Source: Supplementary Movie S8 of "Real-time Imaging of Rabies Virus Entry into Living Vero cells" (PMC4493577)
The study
The authors fluorescently label particles of SRV9, a live attenuated rabies vaccine strain, and follow single particles by time-lapse confocal microscopy in living Vero cells, to study how the virus attaches, enters and behaves inside the cell.

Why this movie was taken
It is part of the work on SRV9 particles and the microtubule cytoskeleton. Vero cells were transiently transfected with GFP-tagged alpha-tubulin (green, reports microtubules); after 24 h, SRV9 labelled with the dye Cy5 (red, reports virus particles) was added and imaging began immediately. No drug treatment is mentioned for this movie. It is a single small field (70 by 168 pixels) with 7 frames, acquired at 13.4 s per frame. A white arrowhead is drawn in the frames; the caption does not say what it marks. No clock or scale bar is visible in the first and last frames, and no scale is given.

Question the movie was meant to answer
How do the red virus particles behave over time, and what is their spatial relation to the green microtubules?

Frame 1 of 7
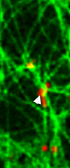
This Vero cell is meeting rabies vaccine virus, and the film asks whether the particles use its microtubules as tracks. GFP-tagged α-tubulin co-assembles with the cell's own tubulin, so thin microtubules and thicker bundles appear as a branching, crossing network. Cy5 reports SRV9 particles. From other work, rabies virus binds surface receptors through its glycoprotein, enters largely by clathrin-mediated endocytosis, and fuses with acidified endosomes. Dynein and kinesin can haul such endosomes along microtubules, whereas free diffusion of something this large through crowded cytoplasm is slow and undirected.

At this moment several virus signals already lie on or beside microtubules. The largest group, by the arrowhead, sits where bundles converge and includes a portion drawn out along one of them, probably several particles or virus-filled vesicles lined up, or one moving during the scan. A second spot overlaps tubulin strongly at another junction, with a fainter one beside it, and two more lie in the denser mesh farther along the bundles.

Overlap alone does not show attachment: a particle on the plasma membrane above a microtubule could look the same at this resolution, and Cy5 cannot distinguish intact virus from an emptied envelope. Movement that follows a filament would be stronger evidence for transport.

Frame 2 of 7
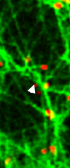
SRV9 signals are leaving the shared junction in different directions, and new ones have arrived. The drawn-out group by the arrowhead has come apart in 13.4 s. One signal stays on tubulin where the bundles meet, while two small faint ones lie just off the bundle; the arrowhead now marks the farther of these. If that signal came from the group, the marked virus has stepped away from the thick bundle rather than along it. A bright signal sits farther along the bundle, where a side filament joins. Because the bundle keeps much the same course, motor-driven sliding of a virus-carrying vesicle along it is a reasonable guess, but with one long interval and several similar spots their identities are uncertain. The break-up favours several particles or vesicles over a single stretched one.

Mobility is uneven: the pair in the dense mesh barely moves, perhaps tethered or still docked at the membrane, and the signal at the other junction shifts slightly and fades, perhaps leaving focus.

Distinct virus signals have roughly doubled, including a large one on the thick upper bundle and one in the meshwork, mostly beside a thin filament. Virus was added just before imaging, so these could be new arrivals at the surface or particles entering the focal plane.

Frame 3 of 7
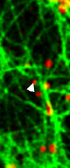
Virus behaviour is now diverging between signals on and off the microtubules. The bright SRV9 signal at the side-filament junction has shifted a short way back along the bundle, toward the nearly stationary particle above it, and has stretched along the bundle's axis. That alignment favours confinement to the track, perhaps a vesicle pulled by opposing dynein and kinesin, though two adjacent particles or motion during the scan could also produce it. If this is the signal that travelled outward earlier, it has reversed.

The two small off-bundle signals draw apart. The marked one shifts by a little less than its own width, while its neighbour and the junction signal beside it hardly move, so the step is its own rather than a shift of the whole virus channel. It does not sit on a clear filament, and it now has a faint shoulder that may be a second particle.

Another particle has left the end of a thin filament and entered a gap between filaments, with almost no tubulin overlap. It may be drifting on the plasma membrane or in cytoplasm, or following a microtubule too faint to detect, so not all movement here has a visible track.

The lower pair moves little. Fine microtubules look clearer, through remodelling or a slight focus change, which could also alter apparent overlap.

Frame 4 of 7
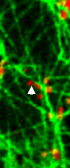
SRV9 now crowds around the microtubule junction, fitting the idea that filaments capture particles. The isolated signal seen in the gap is gone, and a smaller one now sits on tubulin just above the junction. It may be the same particle docking onto a microtubule, but a loss from focus plus a separate arrival would look alike.

By the arrowhead, what was one small signal with a faint shoulder is now two: a compact one beyond the filament, which the arrowhead follows, and a second stretched along a branch entering the bundle. That alignment suggests movement on the track. The elongated signal lower on the bundle has become compact, with another beside it across the fork, which strengthens the two-particle reading.

Most other virus signals shifted a short distance in the same direction while the tubulin network largely stayed put. Such shared motion, perhaps channel misregistration, argues against independent motor transport and makes the lower pair's increased overlap weak evidence for attachment.

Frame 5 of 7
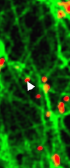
SRV9 particles are now moving independently, which a channel offset cannot fully explain. The lower pair, nearly still until now, separates in opposite directions: one signal retreats into sparser mesh while its partner moves the other way, staying against the thick bundle. The two-part signal beside the fork shifts away from it, roughly along a side filament, which suits motor-driven transport. A small sideways shift common to most signals persists, so only movement beyond it is informative.

The arrowhead's particle advances slightly toward the thin filament, and its edge now overlaps tubulin. That could be an endosome engaging the track, but the step is small. Its elongated neighbour has vanished from the branch; it may have joined the enlarged signal at the junction, left focus, or even be the particle now marked.

Several filaments nearby look dimmer or broken, through remodelling or a focus change, so a gap in tubulin does not prove a particle is off a microtubule.

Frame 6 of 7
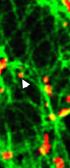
The arrowhead's SRV9 particle seems to have engaged the microtubule network. It makes its longest step so far, more than its own width, toward the tubulin-rich patch, and now overlaps tubulin at the end of a thin filament leading back to the main bundle. Its nearest neighbours on that bundle shifted slightly the other way, so common drift cannot explain the step. Capture of a virus-carrying endosome, followed by dynein or kinesin transport, is plausible, but one jump in 13.4 s does not reveal its path.

Beside the fork, the two-part signal has merged into a streak along a side filament with strong tubulin overlap, and its neighbour now sits on the junction; both fit association with tracks. The off-filament particle below the arrowhead is gone, while a smaller one appears against the bundle, possibly the same particle docking.

The cell's virus load in this field also jumps, with the area covered by virus signal about half as large again. Farther down, a small signal has been replaced by a large elongated cluster, and a separate large signal appears on a filament across the mesh. Clustering or new arrivals could explain this. The tubulin network stays about as bright and sharp as before, which argues against a large focus change, although particles just above or below the plane could still have entered it.

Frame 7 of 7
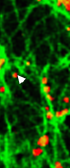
The arrowhead's SRV9 particle keeps travelling away from the junction toward the thick bundle on the far side, by more than its own width and much farther than the slight shift shared by particles on the main bundle. Its course bends: the last step headed obliquely past the tubulin-rich patch, while this one runs almost straight toward the bundle. Continued progress to the same side suits directed transport of a virus-carrying vesicle better than random drift, and the bend could be a change of track. However, it has left the filament end where I thought it had engaged, and now only its leading side overlaps faint tubulin, so that contact was brief or coincidental and any track is unresolved.

On the main bundle, SRV9 signals form a row along the filament, and the streak beside the fork resolves into two, so it was probably neighbouring particles. The large lower cluster also splits, one part overlapping tubulin and the other largely clear of it. The large signal across the mesh disappears while nearby microtubules change, perhaps through defocus.

Overall, virus signals have become more numerous, many stay close to microtubules and some move directionally, but contact is intermittent. Without microtubule disruption or motor inhibition, the movie supports microtubule-based transport without proving it.

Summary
Rabies virus enters cells inside endosomes, and in neurons it has been seen travelling in acidic compartments along axons (PMC4148448). At 0 s, a few Cy5-labelled SRV9 signals already lay on or beside GFP-tubulin filaments, with the largest group where bundles converge. By 13 s that group had separated, and the marked signal lay just off the bundle. At 27 s another signal was stretched along the main bundle while one sat in a gap between filaments. At 40 s more signals surrounded the junction, and the marked particle stood apart from an elongated neighbour. Much of the movement into that frame was shared by many signals, but opposite movements by 54 s showed independent motion. From 13 to 80 s the marked particle moved step by step away from the junction toward another thick bundle, touching a filament end at 67 s and then leaving it on a bent course. Distinct virus signals rose from about six to about sixteen, as expected when virus has just been added. Late on, signals formed a row along the main bundle, and a large cluster lower down appeared and divided. The main bundle persisted while finer filaments changed. Identities across 13.4 s gaps are uncertain, especially between 27 and 40 s, when the marked signal could have been either of two neighbours.

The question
The movie answers partly. Many SRV9 signals stay on or beside microtubules: in every frame, tubulin under the virus is about 1.3 to 1.7 times the field average. Bundles and junctions are favoured, as in frames 1, 4 and 7. Behaviour is mixed: some signals barely move, others shift along filaments, and the marked particle advances to the same side in every interval from frame 2 to frame 7, beyond the shift shared by its neighbours. That persistence suits microtubule-based transport, but the particle overlaps tubulin only intermittently, and in frame 7 mainly at its leading edge. Frame 3 also shows a particle clear of visible filaments. Companion movies give some support: in one nocodazole-treated cell, large steps per interval were rare (about 1 in 100, against about 1 in 6 in one untreated cell, by automatic linking). Those are different cells with a membrane dye, so they do not identify the track here. Without depth information, an entry marker or drug treatment in this cell, the frames cannot show whether particles are internalised, physically attached to microtubules or driven by motors.

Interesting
First, the marked particle travels roughly parallel to the connection between the junction and the neighbouring tubulin patch, but beside it, and then bends toward the far bundle. A dim microtubule, a switch between microtubules, actin-based movement or drift on the plasma membrane could explain this. I am moderately sure of the directed motion and unsure of the track. Faster three-dimensional imaging of tubulin and virus with nocodazole, dynein inhibition or actin disruption would separate these.

Second, signals remain in a row along the main bundle, near its branches, through frames 6 and 7. Intersections might pause endosomes through opposing motors, or surface particles might simply overlie the bundle. Confidence is low to moderate. Measuring dwell times against randomised positions, with an endosome marker, would test it.

Third, virus signal grows most between frames 5 and 6, including a large signal near the lower bundle that separates in frame 7. The tubulin image stays about as sharp, so a large focus change is unlikely. Endosomes may cluster or exchange virus, but new arrivals or particles crowding below resolution are equally possible. Confidence is low. Labelling Rab5 with two colours of virus and imaging z-stacks would distinguish them.

